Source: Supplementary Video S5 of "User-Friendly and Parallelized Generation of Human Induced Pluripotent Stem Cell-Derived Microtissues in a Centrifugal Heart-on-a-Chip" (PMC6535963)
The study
The authors build a microfluidic chip whose dog bone-shaped chambers (shaft 150 µm wide, 1 mm long) are filled with cardiomyocytes by centrifugation, and measure the motion of the resulting small cardiac tissues by video.

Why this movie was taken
It is the pre-drug recording in a test of the β-adrenergic agonist isoproterenol (1 µM); companion videos cover the same test during and one day after treatment. It shows one tissue of human iPSC-derived cardiomyocytes (line GM25256) on day 6 of culture, untreated. Imaging is bright-field with no fluorescent marker; the paper gives a capture rate of 17 frames per second. Two views of the same field are side by side; probably one is raw video and the other carries the optical-flow arrow overlay (red arrows in the paper), but the panels are not labelled. Below is a graph of spatially averaged speed (µm/s) against time (s), with a red dot marking the current time, from 0 to about 12.8 s. Scale bar 150 µm.

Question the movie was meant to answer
How does the tissue move before the drug is given: how often, how fast, in which direction, and how regularly?

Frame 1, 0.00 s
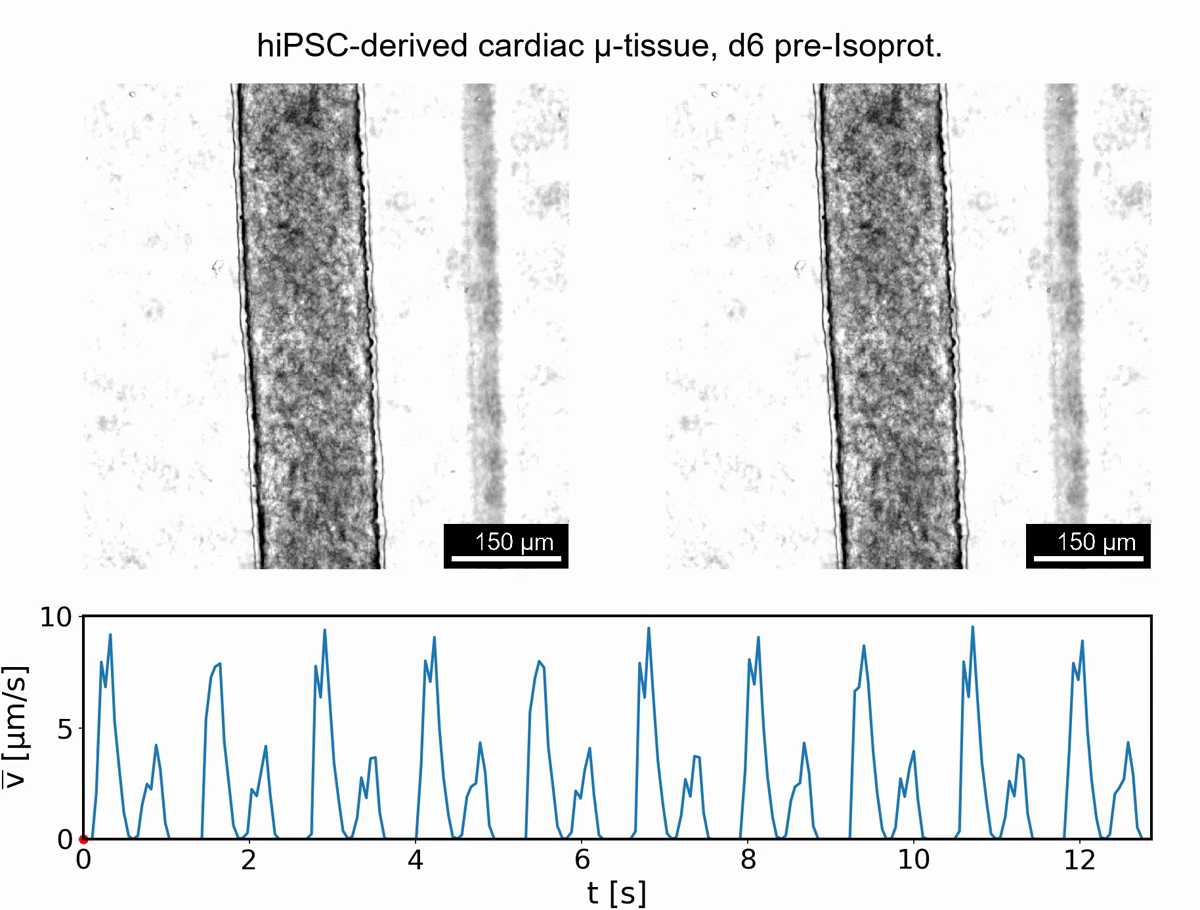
The shaft of the chip holds a dense strip of human iPSC-derived cardiomyocytes, packed from wall to wall so that single cells cannot be told apart. In cardiomyocytes generally, an action potential opens L-type calcium channels, and the entering calcium triggers further release from internal stores. Calcium binding to troponin then lets myosin pull on actin. Gap junctions pass the excitation between cells, so a connected tissue can contract as a unit, and it relaxes as calcium is pumped back out of the cytosol. iPSC-derived cardiomyocytes commonly beat spontaneously.

This recording sets the baseline for isoproterenol, which through β-adrenergic receptors, cAMP and PKA would be expected to quicken pacing, contraction and relaxation. The full speed trace already shows ten regular cycles about 1.3 s apart, roughly 46 per minute. Each has a fast peak of about 8–9.5 µm/s and, some 0.55 s later, a slower one near 4 µm/s, probably contraction followed by relaxation. Speed carries no sign, so direction must come from the tissue itself.

At this moment the tissue is resting between beats: the marker sits at zero speed and no motion arrows overlie the cells. Because zero speed could also mean a held contraction, the rest reading relies on the large peak coming next.

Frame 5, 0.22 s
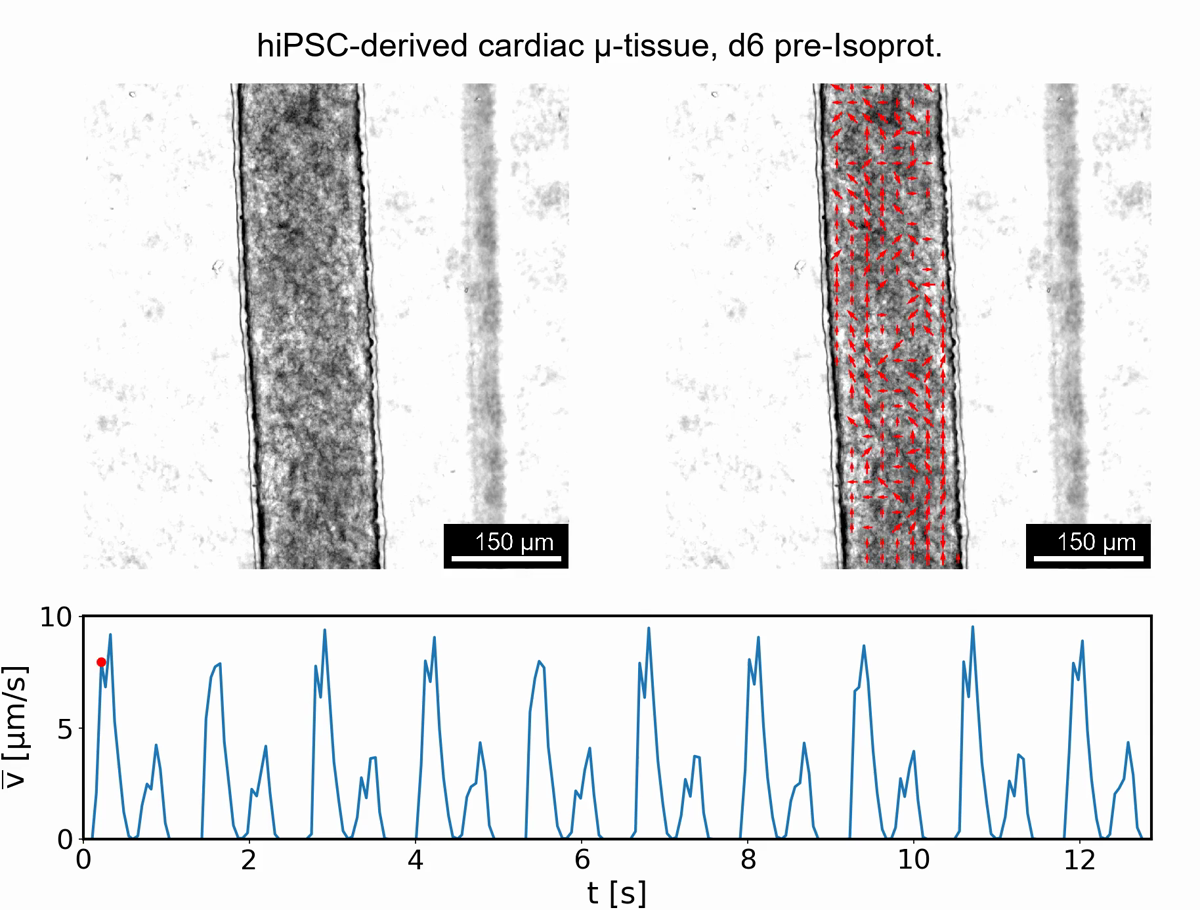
The tissue has left rest and is now contracting, which supports the earlier reading of the zero-speed moment. At 0.17 s motion arrows lie only toward the two ends of the visible shaft, and mean speed is about 2 µm/s. One sample later, at 0.22 s, they cover nearly its full length at about 8 µm/s, so the cells go from barely moving to fast motion within about 60 ms.

Such a steep, shared rise fits electrically coupled cardiomyocytes activated almost together. The brief quiet in the middle need not be a travelling wave: paced monolayers of such cells conduct at about 9–11 cm/s (PMC7844414), so excitation would probably cross this 0.7 mm view in under 10 ms.

At 0.17 s both ends move the same way, toward the end of the view farther from the scale bar (here called the near end). The still mid-shaft is therefore not being pulled evenly from both sides. The near half is briefly stretched while the far half is compressed, as expected if cells at or beyond the near end develop force first. At 0.22 s the whole shaft is moving mainly toward the near end, with scattered oblique and sideways motion that suggests imperfect cell alignment.

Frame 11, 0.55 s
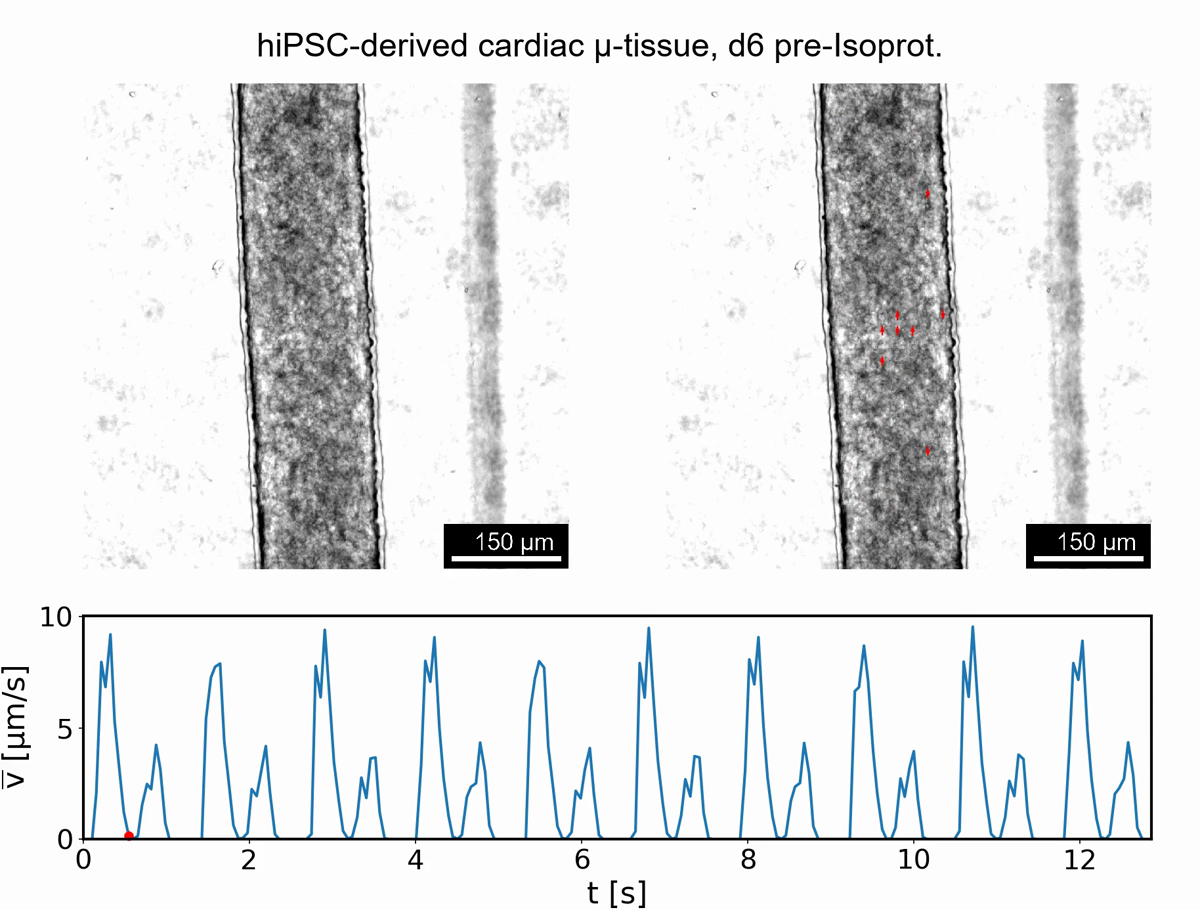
The tissue has completed the fast phase of this beat and is now nearly still, close to its greatest shortening rather than at rest, and the slower peak is still to come. On the way its direction reversed. As mean speed dips to about 7 µm/s at 0.28 s, much of the near half already moves back toward the far end while the far half still moves partly toward the near end, so the two halves converge. At the peak of about 9 µm/s, at 0.33 s, nearly all cells travel toward the far end.

The cells are first carried roughly half a micrometre toward the near end. The near half then finishes about 0.4 µm beyond its resting place toward the far end, and the far end lies slightly the other way. The visible shaft is thus shorter by about 0.1%, and most of the 2 µm average path is back-and-forth. This looks like a tug-of-war, with force probably rising first toward the near end and then farther along; a 0.1 s turn is too slow for conduction alone.

The cells do not stop together: the near end quiets first, while the middle and far half keep moving until about 0.50 s. Local load or contraction duration may differ.

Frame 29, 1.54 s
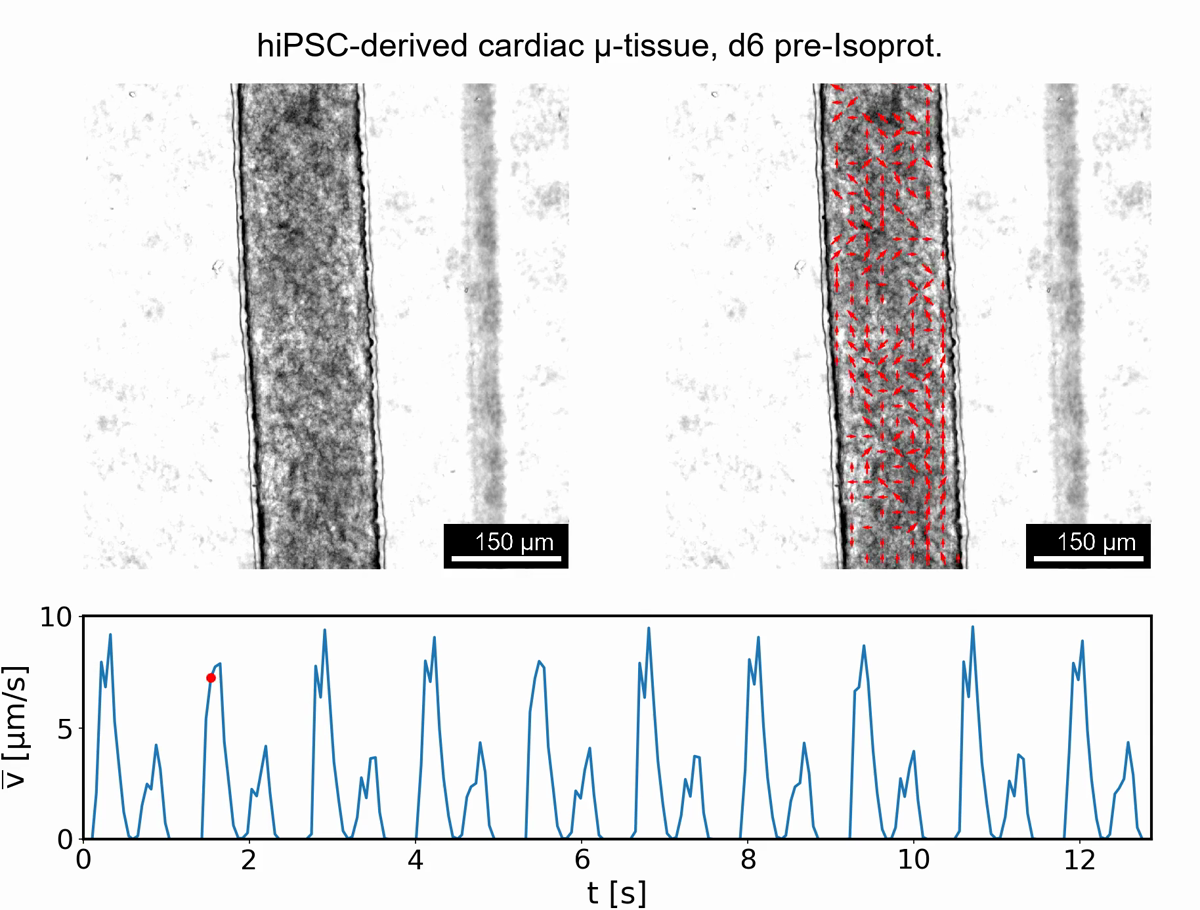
The tissue relaxes, rests and starts its second beat. Release has two stages with opposite directions. At 0.72–0.77 s patches, mostly in a strip along one side wall, slide farther toward the far end. By 0.88 s, when mean speed peaks near 4 µm/s, most of the shaft moves back toward the near end. Probably the cells toward the near end slacken first, as SERCA and sodium-calcium exchange clear calcium, while others still pull; when those let go, elastic recoil returns the strip. Length recovers slowly until about 0.8 s and then mostly within the next 0.2 s.

The slower peak sums to only about 0.8 µm of path against 2 µm in contraction, yet the tissue is back at its resting position by about 1.1 s. Path differs because the contraction swings back and forth more, not because recovery is incomplete.

The tissue then stays still until about 1.4 s, presumably in diastole while pacemaker cells drift toward threshold. The new beat, 1.3 s after the first, again sends nearly the whole shaft toward the near end at 1.49 s. At 1.54 s directions are mixed, with many oblique arrows, as the near end begins to turn back.

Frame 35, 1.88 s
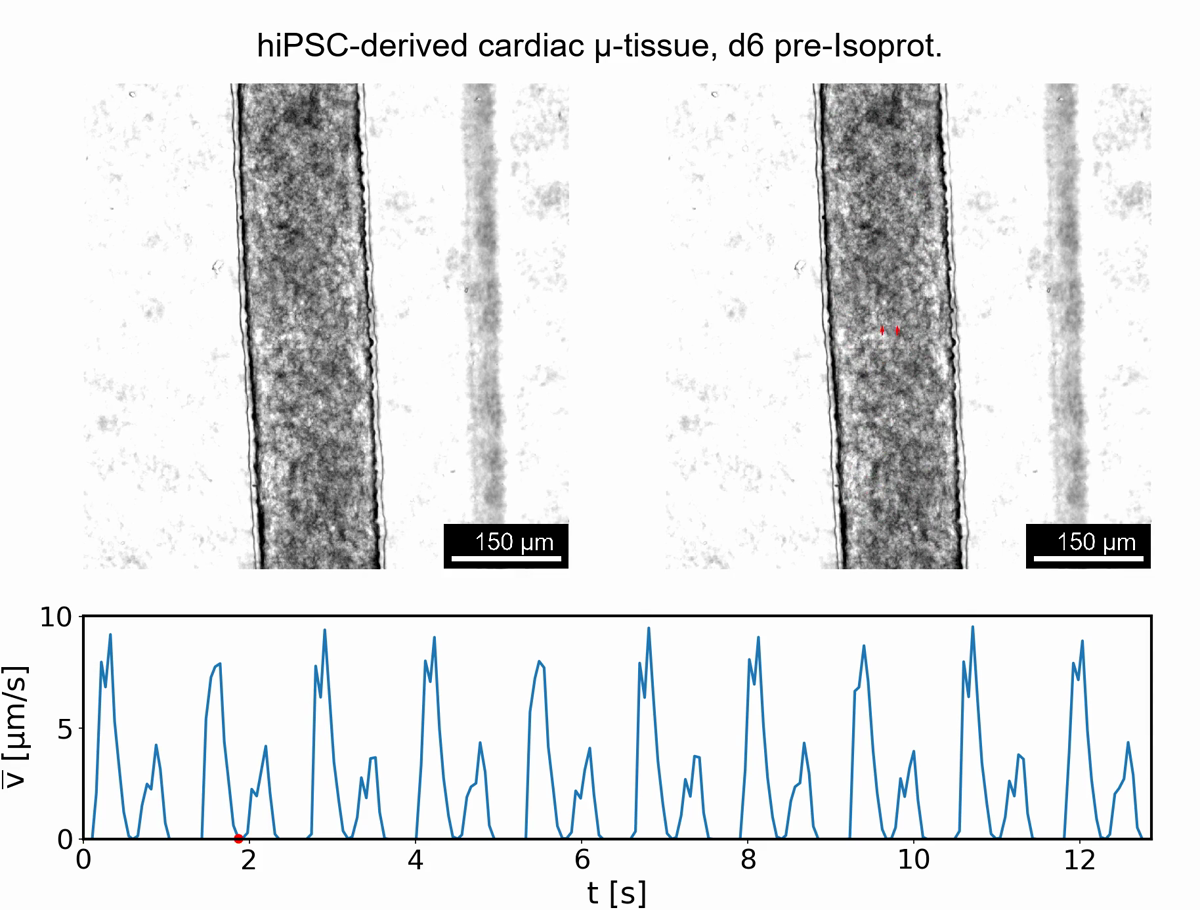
The tissue completes the contraction of its second beat and is almost motionless, near its greatest shortening. Having turned, nearly all of it travels toward the far end at 1.60 s, and mean speed peaks near 7.9 µm/s at 1.66 s, falls to about 4.4 at 1.71 s and is close to zero by 1.88 s. The near half again stops about 0.4 µm past its resting place, where cross-bridge force probably balances recoil and anchorage.

The wind-down is again uneven. By 1.77 s the near end is nearly quiet, while cells in the middle and far half still move, mainly along the shaft, and the last small motion is in mid-shaft. Because the first beat ended in a similar way, a lasting local difference in load, attachment or contraction duration seems likelier than chance, though two beats are few.

This stroke peaks lower than the first (about 7.9 versus 9.2 µm/s) and shows no dip at the turn, but it lasts a similar 0.45 s, sums to the same 2 µm of average path and shortens the shaft by the same small amount. The cells therefore contracted about as far, and peak speed alone is a noisy baseline at this frame rate.

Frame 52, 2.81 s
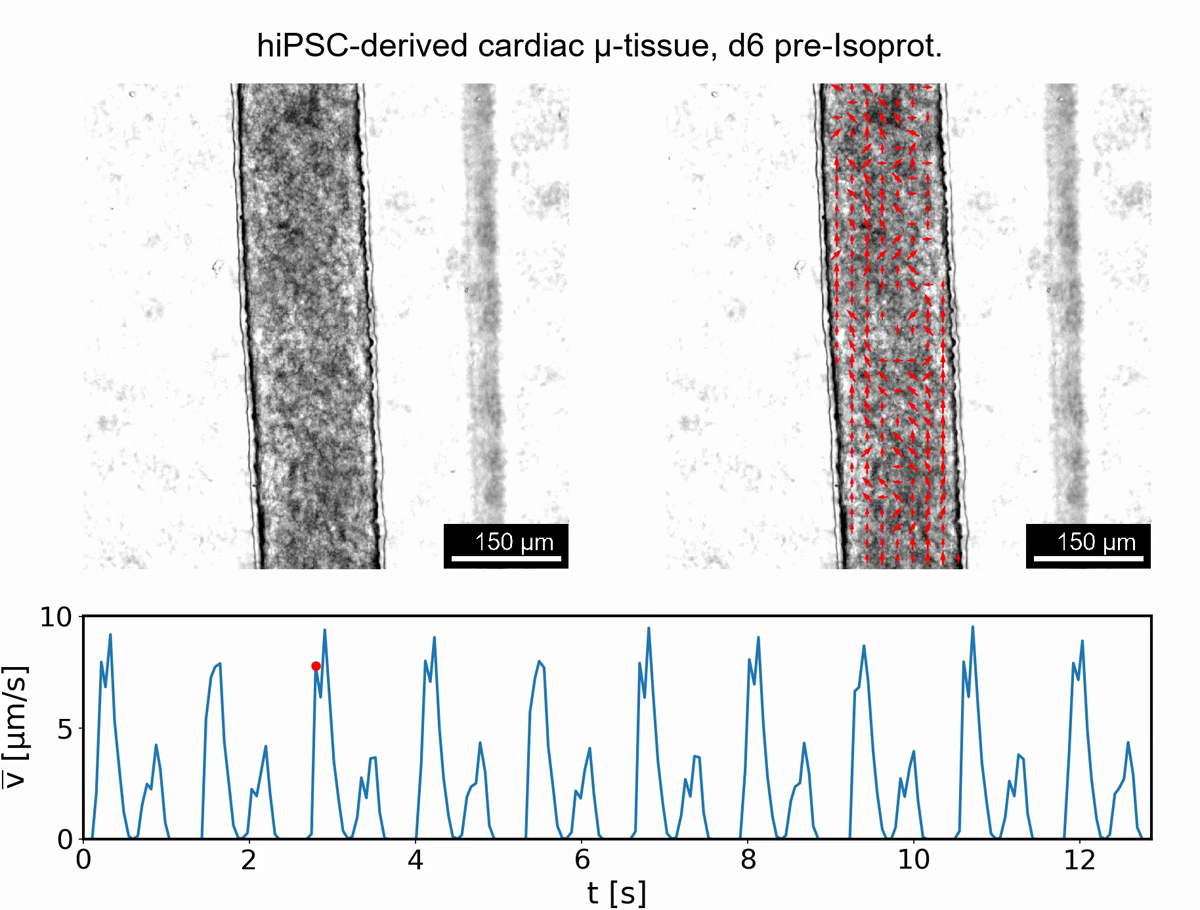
The tissue relaxes from its second beat, rests and begins its third contraction. It holds almost still only briefly near 1.88 s. By 2.04 s scattered patches, most in one wall strip, slide toward the far end; at 2.10 s the strip dominates. By 2.21 s, at about 4.2 µm/s, most of the shaft moves back toward the near end, with some oblique motion. Only a few spots still move at 2.32 s. The same two opposed stages followed the first beat, as expected if regions let go in a fixed order and recoil then restores position.

After about 0.35 s of diastolic quiet, the cells contract again at 7.8 µm/s along nearly the whole shaft, once more first toward the near end. The unchanged interval of about 1.3 s suggests steady pacemaking.

The trace dips again just after this moment, yet beats two, five and eight lack a clear dip. A beat spans about 23⅔ frames, so sampling nearly repeats every third beat, and a brief dip at the turn of direction may simply fall between samples in those beats.

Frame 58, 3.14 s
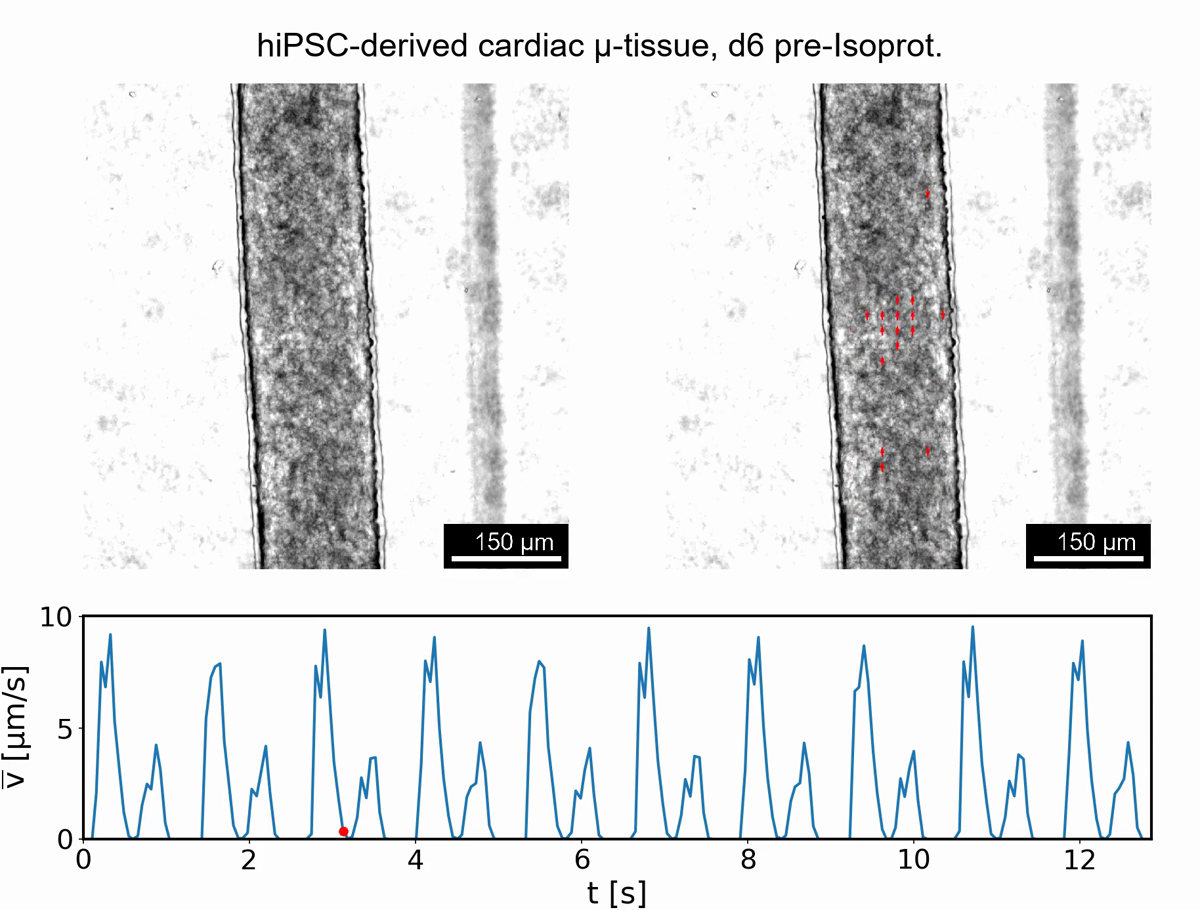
The tissue finishes its third contraction and is nearly still, close to its greatest shortening. Mean speed dips from 7.8 to about 6.4 µm/s, peaks at 9.4 at 2.92 s and falls to about 0.3 by 3.14 s, again about 2 µm of average path.

The dip is the turn of the stroke. At 2.87 s many cells in the near half already move back toward the far end, much of the far half still moves toward the near end, and cells between them move obliquely or sideways; by the peak nearly all move toward the far end. The halves thus converge during the dip, which is therefore not a pause in force but regions pulling against one another. The reversal also means that summed path greatly exceeds net shortening.

The near end quiets first, and the last motion again lies mainly in mid-shaft, along its axis. Three similar endings strengthen the case for a lasting local difference in load, attachment or contraction duration, though motion alone cannot separate these.

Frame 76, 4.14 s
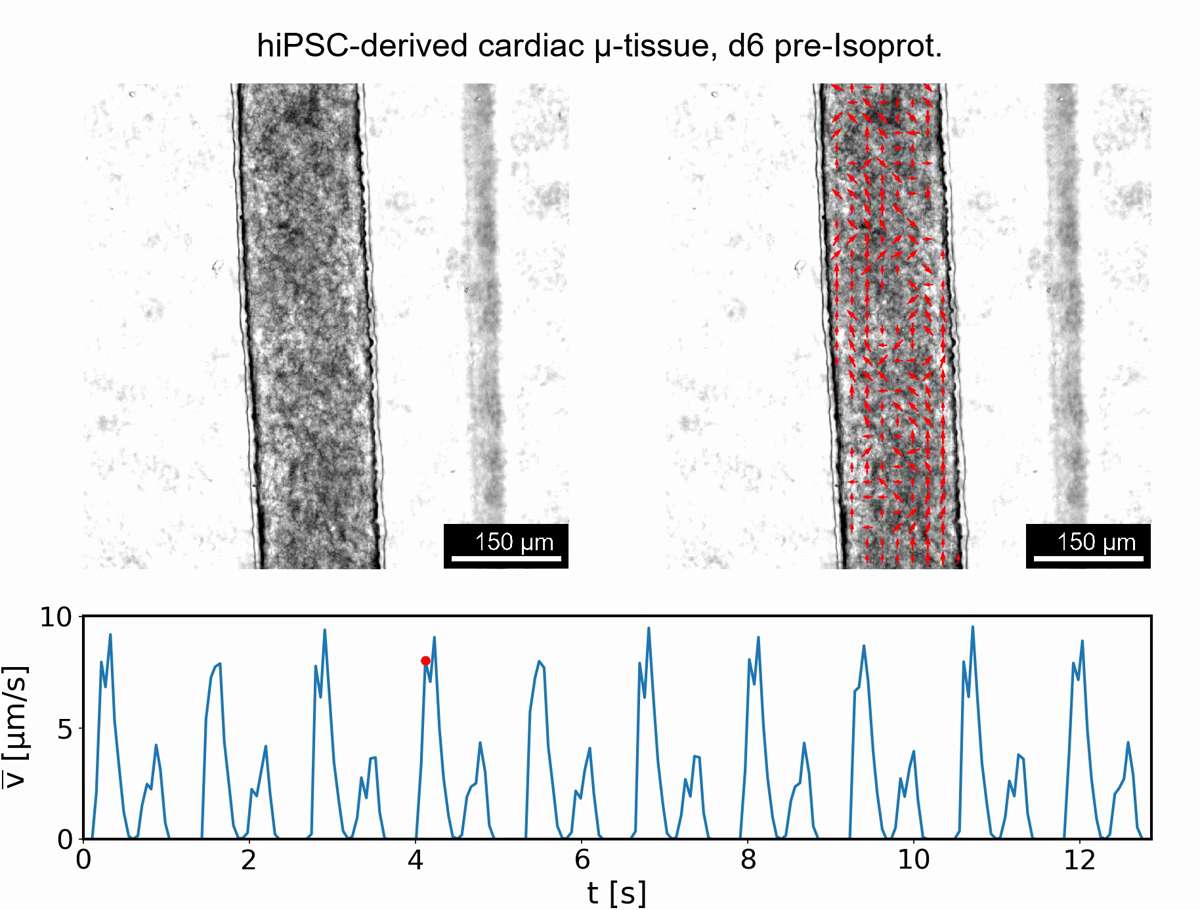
The tissue releases its third contraction, passes through diastole and begins its fourth beat. Release starts in separate patches at about 1 µm/s by 3.31 s, sliding toward the far end. By 3.48 s it has turned: at about 3.7 µm/s most cells move back toward the near end. This return is uneven across the width, for around mid-shaft and beyond the cells on one side move most while many near the opposite wall barely register. Contraction then involves nearly the full width. Slow, patchy calcium clearance, or differences in recoil and wall attachment, could explain this, whereas shared excitation makes contraction more uniform.

No motion registers at 3.70 or 3.81 s, consistent with diastole. The cells then reach about 8 µm/s by 4.14 s, first toward the near end with many oblique arrows, again about 1.3 s after the previous beat. This beat's trace closely matches beat one, including the dip at its turn, which supports steady pacemaking sampled at nearly the same phase every third beat.

